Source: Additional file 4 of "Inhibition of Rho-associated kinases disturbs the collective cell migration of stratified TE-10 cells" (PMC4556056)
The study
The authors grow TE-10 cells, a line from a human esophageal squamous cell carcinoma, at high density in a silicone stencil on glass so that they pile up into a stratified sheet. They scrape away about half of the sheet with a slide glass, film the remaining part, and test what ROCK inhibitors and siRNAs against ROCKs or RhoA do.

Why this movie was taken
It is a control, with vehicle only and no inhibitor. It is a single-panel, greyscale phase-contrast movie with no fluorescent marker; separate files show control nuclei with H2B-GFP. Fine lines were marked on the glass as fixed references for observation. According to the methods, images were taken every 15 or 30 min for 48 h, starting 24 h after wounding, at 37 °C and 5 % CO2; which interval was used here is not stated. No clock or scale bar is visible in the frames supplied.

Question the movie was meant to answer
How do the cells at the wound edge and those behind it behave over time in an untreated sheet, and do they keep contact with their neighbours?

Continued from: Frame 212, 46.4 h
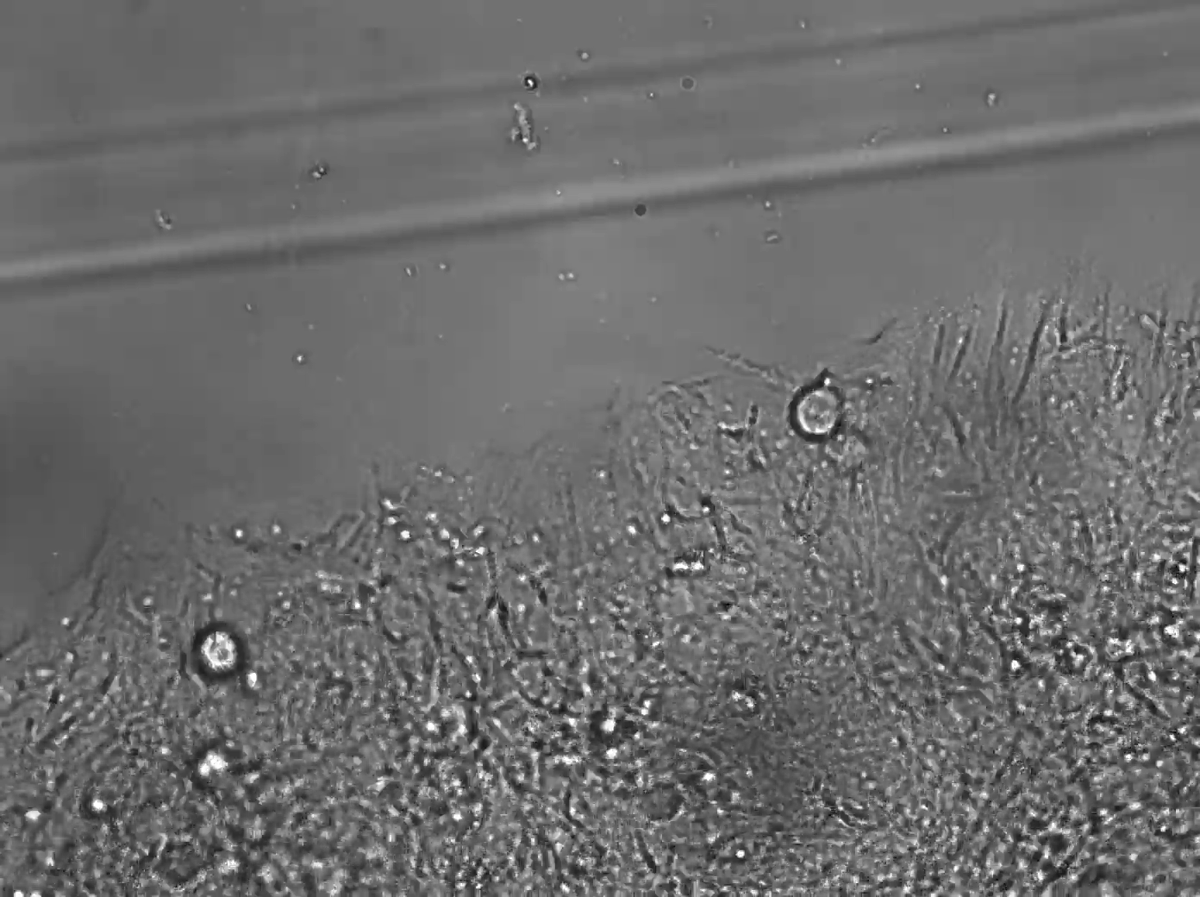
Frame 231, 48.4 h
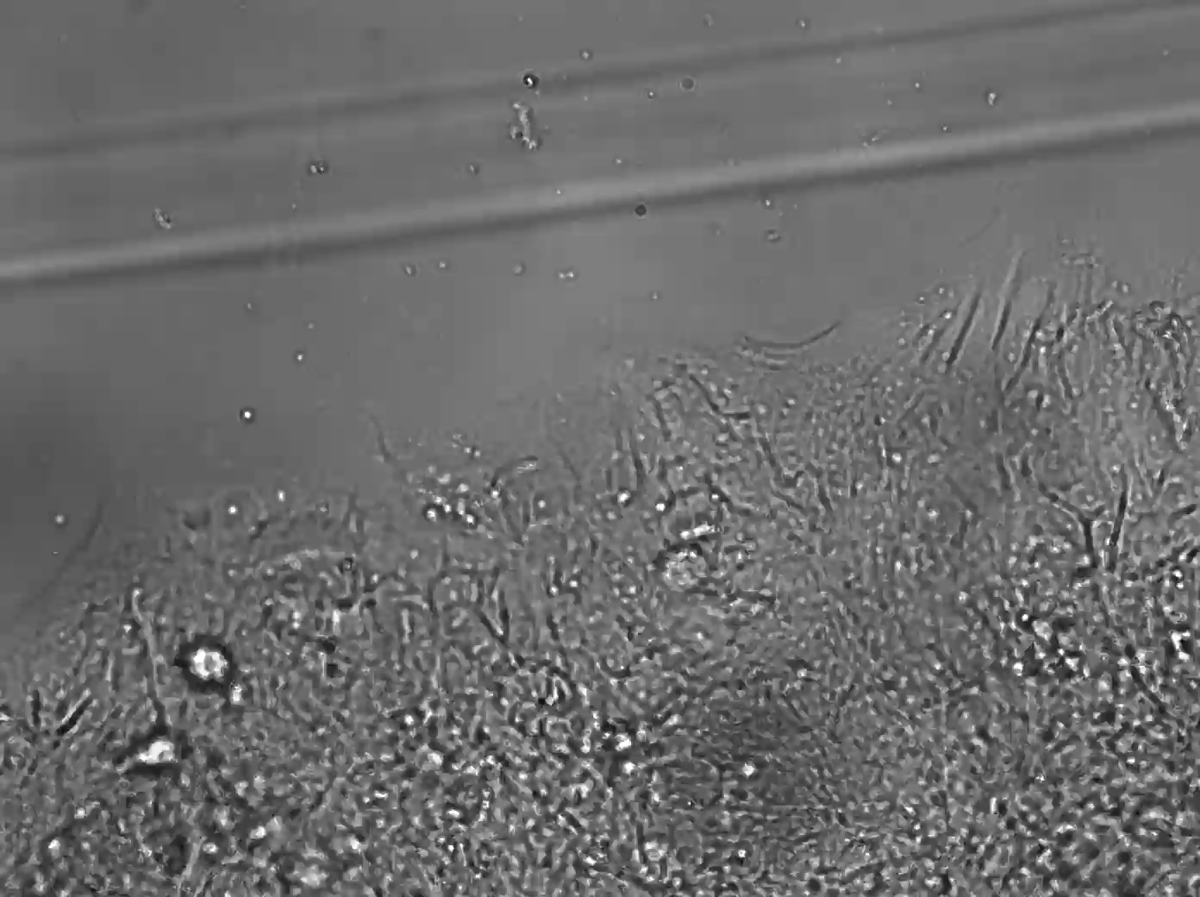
The sheet keeps its front closed while a cell near the edge divides. The single round body on the flank becomes two adjoining, less refractile bodies by 47.0 h, and both have flattened into the sheet by 47.7 h. In the matched H2B-GFP movie its chromatin plate has split by 46.9 h, confirming cytokinesis and respreading. The margin here then moves forward behind a smooth, inward-curving border, probably another tensed actomyosin span, with no visible gap. Further behind the flank, another cell holds a chromatin plate from 46.4 to 48.4 h without separating it, and rounds up visibly by 48.4 h.

In the lobe, lines at the tip lengthen and project further onto the glass by 48.4 h, suggesting renewed protrusion under shared traction. In the bay, the lamella gains little, but granules behind it move outward, so cell bodies are probably catching up; tracked nuclei there also move forward. The dark lines reorganise into a branched pattern by 48.1 h, then shorten.

Deeper in, one persistent bright body shifts sideways and trails a long strand toward the edge, while its neighbour slips back slightly. Their movement is thus a weaker guide to followers than I suggested.

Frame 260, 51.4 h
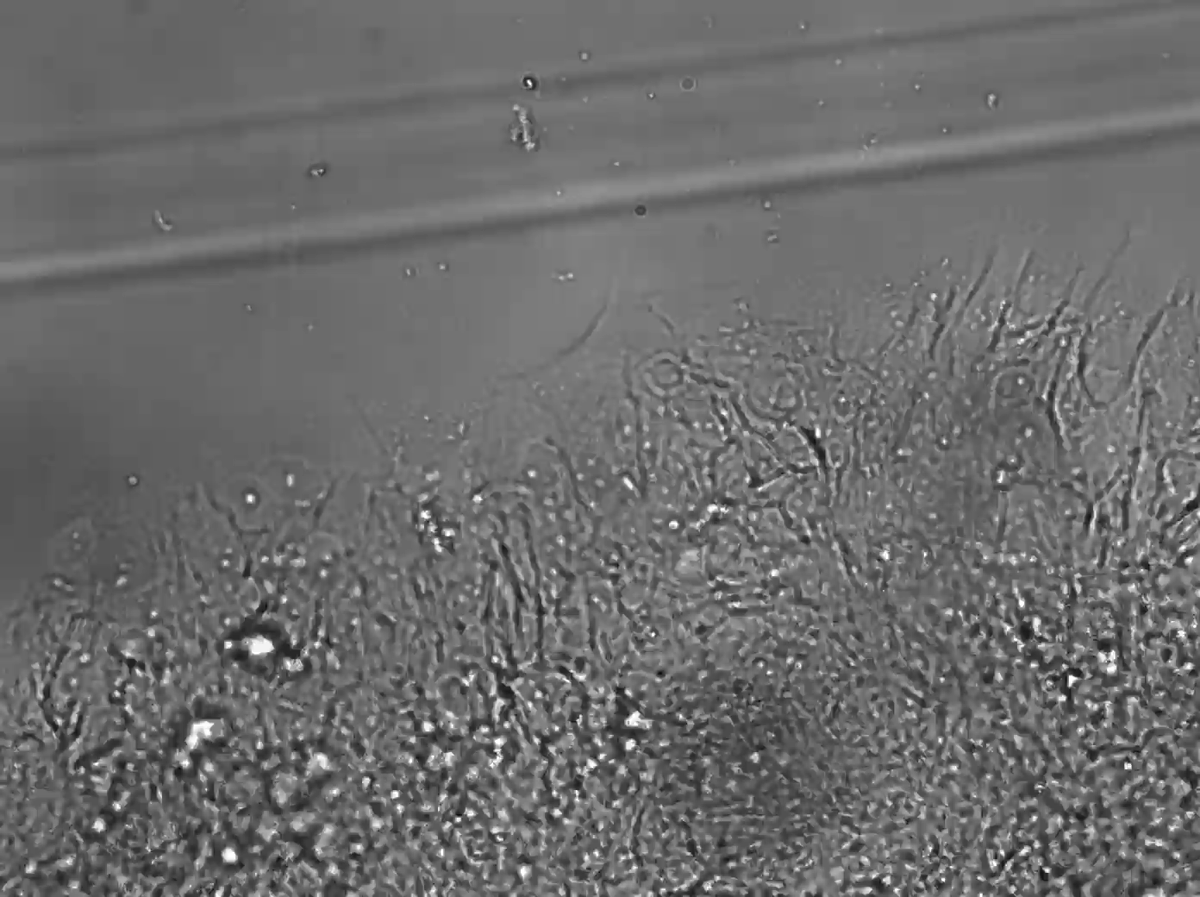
The edge now pulls on a wider stretch of the sheet and still advances without opening a gap. The flank's smooth arc fades by about 50.4 h and thin margin lies slightly ahead of it. By 50.9 h a new curved border spans the shoulder facing the bay, so tensed actomyosin spans probably form, yield and form again as lamellipodia advance beside them. In the lobe, the few tip processes give way to many long lines, some reaching several cells back, so more margin cells now seem to share traction.

Behind the bay, a forked pattern holds from 49.4 to 50.4 h, then becomes parallel lines perpendicular to the edge, suggesting followers realigning with the pull. Nearby granules slip back slightly, but they are a poor guide: tracked nuclei behind the bay keep moving forward, fastest at the edge.

A cell behind the flank stays round to 50.4 h, then flattens. In the matched H2B-GFP movie its chromatin plate persists to 50.0 h, more than three hours in all, and by 50.5 h a single round nucleus lies there. Mitotic exit without division is plausible, although a daughter could be hidden. Both persistent bright bodies become lumpy and drift laterally, favouring dying or loosely held cells.

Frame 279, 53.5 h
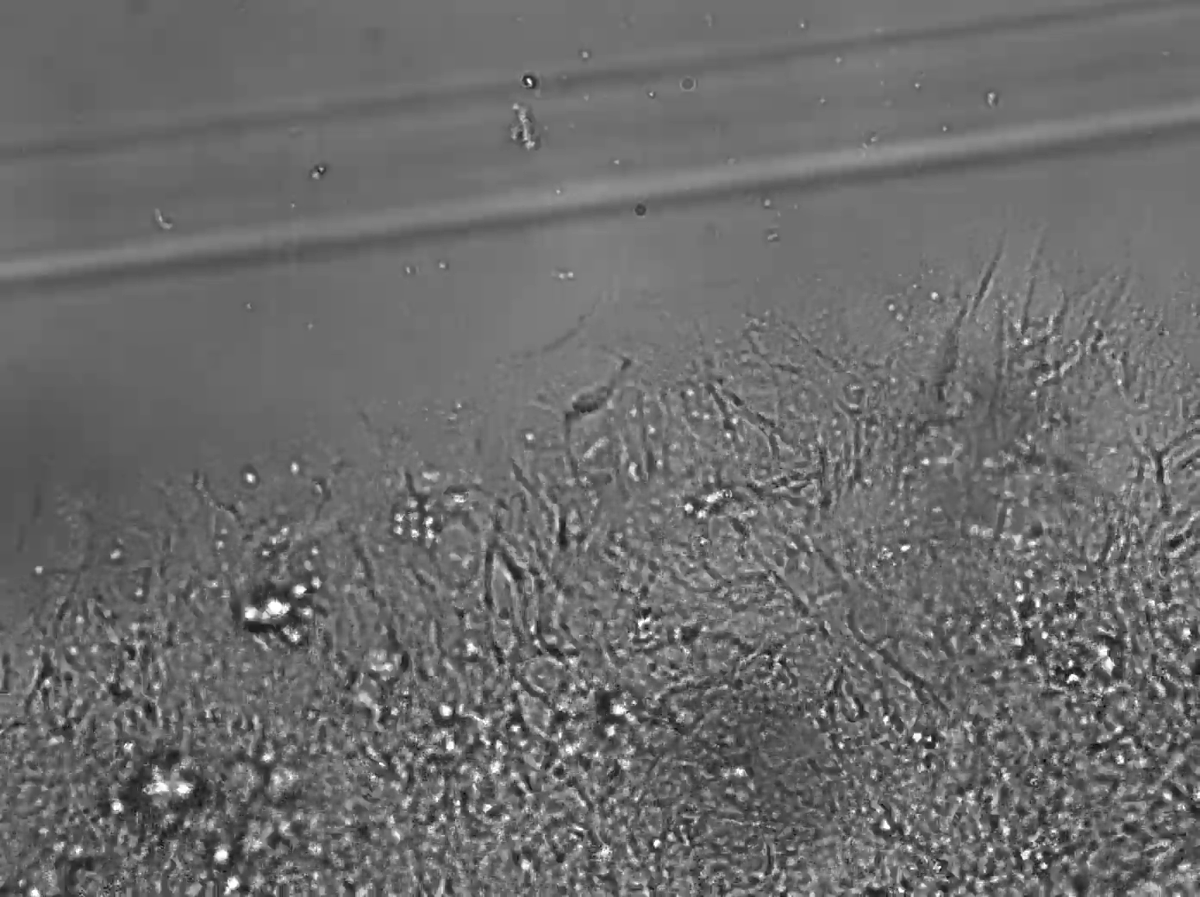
A lobe cell divides while the front around it stays closed. It rounds up by 52.8 h, still joined to a long process reaching toward the glass, becomes two adjoining bodies by 53.1 h and has lost its refractility by 53.5 h, leaving an elongated cell with that process. The matched H2B-GFP movie confirms it, with a chromatin plate at 52.5 h split by 53.0 h. In other cells, actomyosin tension at the cortex drives mitotic rounding (PMC6395754), while retained fibres guide respreading. Nearby, the lobe's many long lines fade to a few stronger ones, so the traction sharing I described was temporary.

On the shoulder, the curved border fades while a cell just behind it draws in by 53.5 h under a dark, spindle-shaped cap, still touching the sheet. A chromatin plate lies beneath it at that time, so this is mitotic rounding rather than a release of tension. In the lobe, another cell shows a Y-shaped chromosome plate at 52.5–53.0 h, suggesting a multipolar spindle. The bay barely advances.

The persistent bright body near the edge breaks into lumps; the deeper one merges with, or is replaced by, a lumpy cluster further back. Both fit dying cells better than migrating followers.

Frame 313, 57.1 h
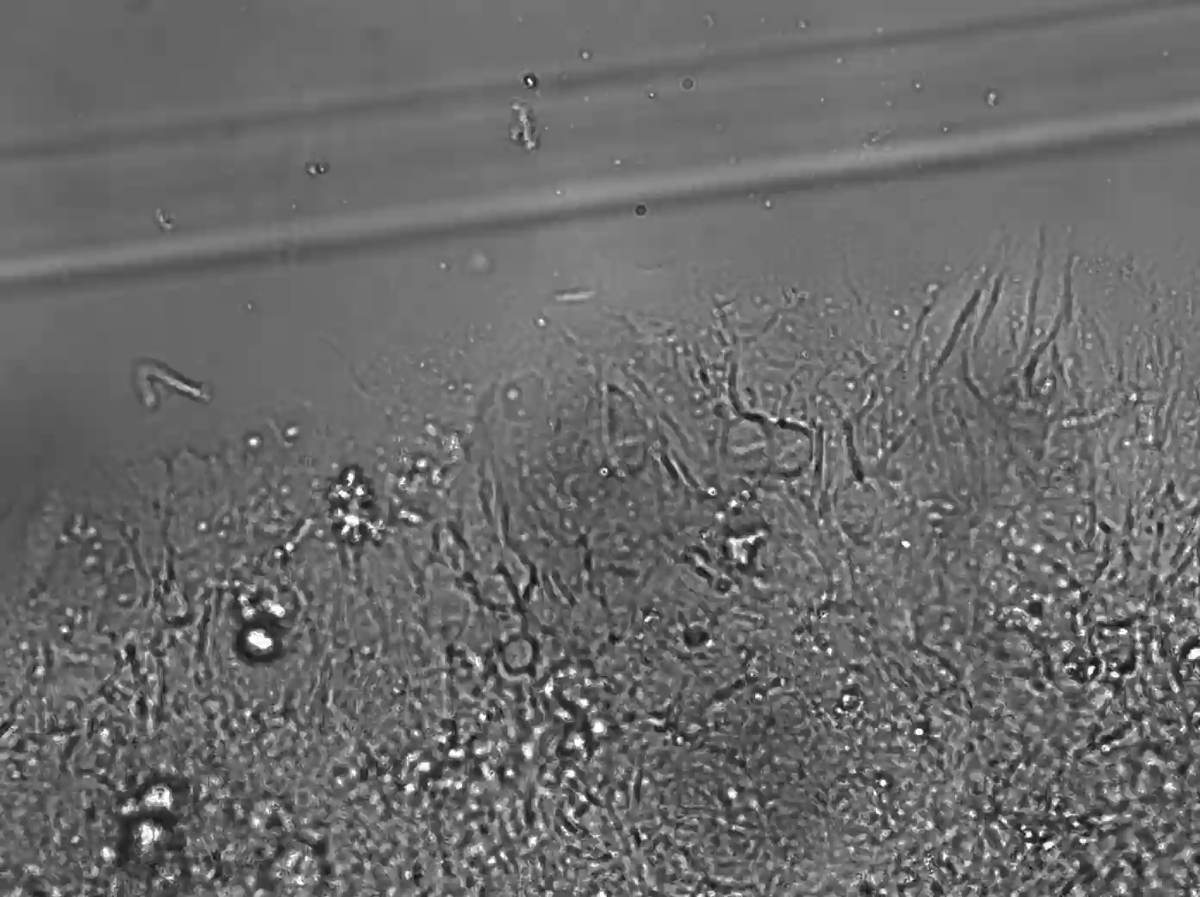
The shoulder keeps its front closed while its cells divide in quick succession. The dark spindle is lost by 54.1 h, leaving a round cell capped by a dark border with a bar inside. In the matched H2B-GFP movie that bar is a metaphase plate, and it has split by 54.5 h. A second cell beside it rounds up around a plate from 55.0 to 55.6 h and has two chromatin masses by 56.0 h, when phase contrast shows a refractile oval; both have flattened by 56.5 h. At 57.1 h three more plates are present: one on the shoulder and two side by side behind it, each within a tight, angular border. Thin margin now lies further out here, so rounding and respreading cost the front little, and the bay gains little.

Behind the bay, cross-linked dark lines form by 54.1 h and shorten by 54.6 h; a new network surrounds a round cell at 57.1 h, so tension or folding there is transient. The lobe keeps pulling through a few strong lines.

A lumpy body appears abruptly near the bay edge at 55.9 h and turns granular, fitting a settled dying cell or fragment. The rods on bare glass also appear suddenly and have no nuclei, so they are debris, not escaped cells.

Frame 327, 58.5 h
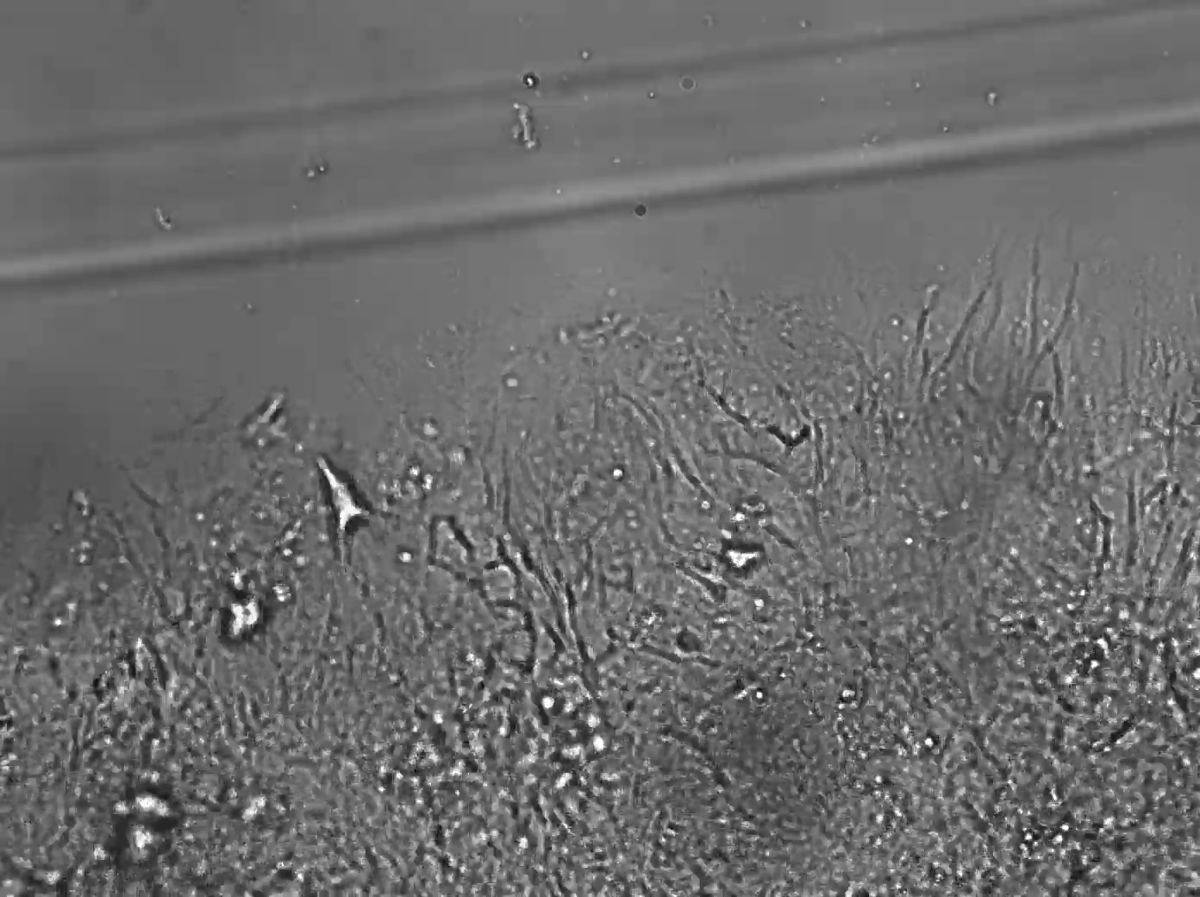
A contracted, blebbing body near the bay edge becomes smooth and polarised. By 57.6 h it is angular with several processes, then by 58.3 h a spindle pointing at the gap with a thin tail across the sheet. That suggests adhesion and organised actin, so my reading of a settled dying cell is weakened. The matched H2B-GFP movie resolves no nucleus in it, however, so it may be an unlabelled cell or a nucleus-free fragment lying over the sheet. Its contact with the cells beneath is unresolved.

Behind the bay, the network gives way to a longer bundle of lines running back from the edge, and the round cell's outline fades by 58.5 h. Pull is probably reaching followers again, though folding remains possible. New lines also appear behind the lobe's outer side, while the tip holds its position.

The mitotic cells on and behind the shoulder divide together: all three chromatin plates seen at 57.1 h have split by 57.6 h, and the angular outlines then relax as the daughters respread.

Both rods move to the margin while other debris stays fixed. Unseen lamellae may be drawing them rearward by actin flow, though drift is possible.

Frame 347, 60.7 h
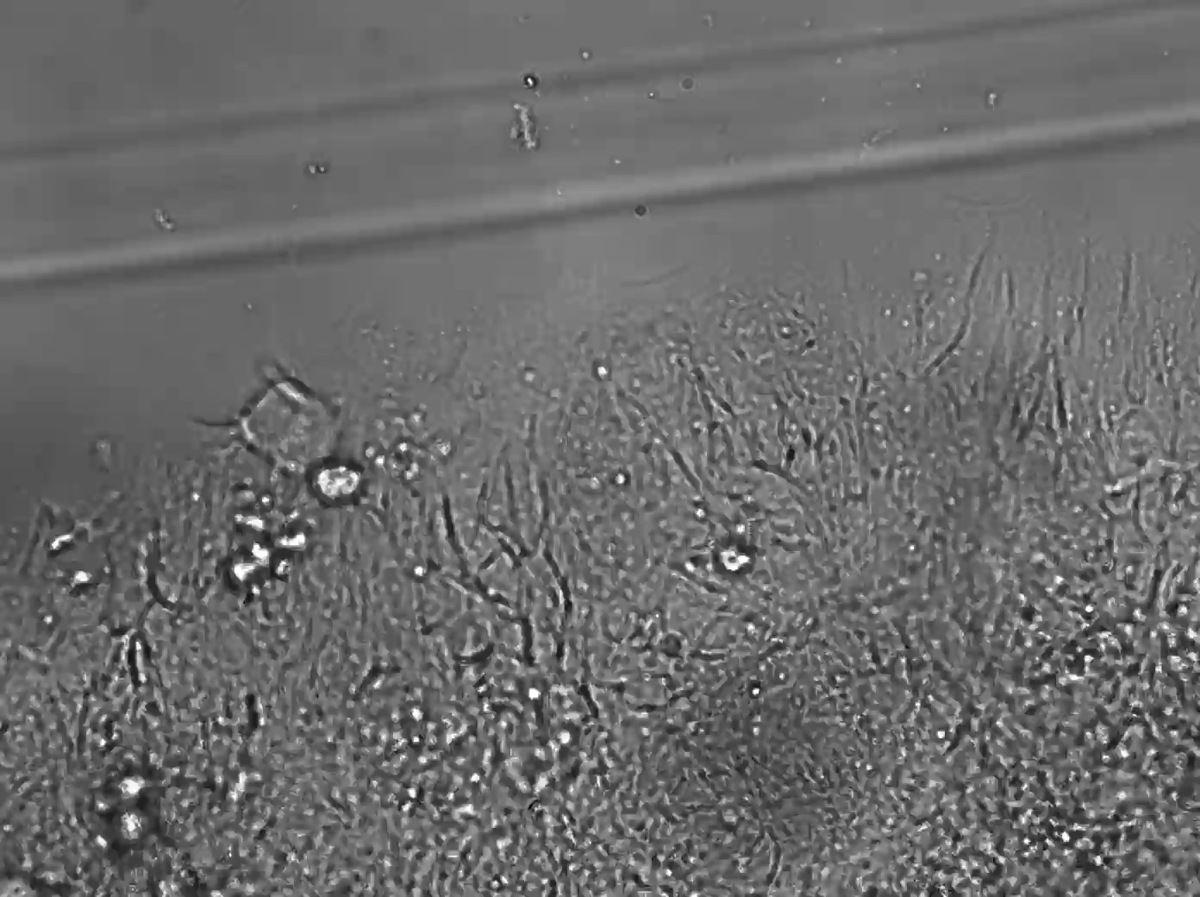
A margin cell on the shoulder begins mitosis and pulls in its edge. In the matched H2B-GFP movie it has held two large, touching nuclei since filming began, so it is binucleate. Both are intact at 58.5 h, and by 59.1 h their chromosomes form one condensed mass. The cell is broad at 59.3–59.6 h behind a smooth, taut border. That border shortens from 60.3 h, leaving a polygonal outline with spikes at its corners by 60.7 h. In other cells, cortical actomyosin tension rises abruptly at prometaphase entry (PMC6395754), which would explain this retraction and the spikes as attachments left at the corners. A bright rod rides on the border and is probably the same debris that lay on the glass.

The spindle-shaped body behind it shortens by 59.3 h, loses its pointed front by 59.6 h and is round and refractile from 60.3 h. Its polarised state was therefore brief. It has no resolvable nucleus, so loss of adhesion fits better than mitosis.

The nearby persistent bright body breaks into a cluster of lumps, strengthening the case for a dying cell. In the lobe, several thick lines give way to one long line among many finer ones, so traction is probably shared again. The front shows no clear gap.

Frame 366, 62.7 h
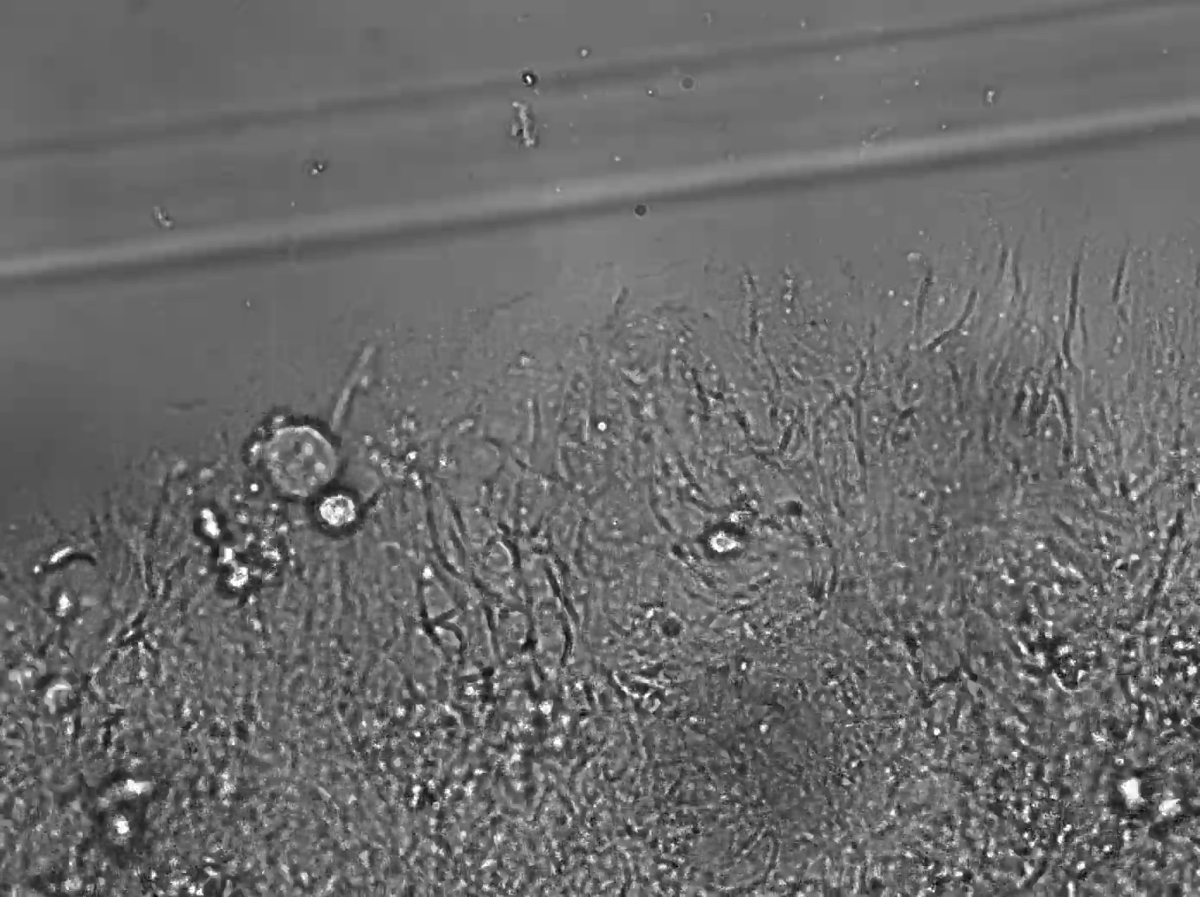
The binucleate shoulder cell finishes rounding for mitosis, so its part of the front slips back. Its spiky polygon persists to 61.3 h, then becomes a rounded outline by 61.7 h and a nearly circular body with small blebs by 62.7 h. In the matched H2B-GFP movie its pooled chromosomes tighten from an irregular clump into a bar but do not separate. Cortical myosin tension winning over loosened adhesion is the likely mechanics. The rod now projects over the glass from beside the cell, with a hook at its tip, as expected of attached debris.

The neighbouring refractile body stays round for over two hours without daughters or a resolvable nucleus. Both lie close together and shift rearward, perhaps through retained contact. At the far end, another cell takes on a round outline by 62.1 h around a star-shaped chromatin mass, present since 60.7 h, that forms no plate.

Behind the bay, dark lines rearrange into loops and forks, while the lobe's one long line gives way to several shorter ones, so pull is probably still being redistributed. Thin margin beside the round cells shows no clear gap. Two bright bodies emerge deep behind the lobe by 62.7 h without clear mitotic chromatin, perhaps loosened or dying cells.

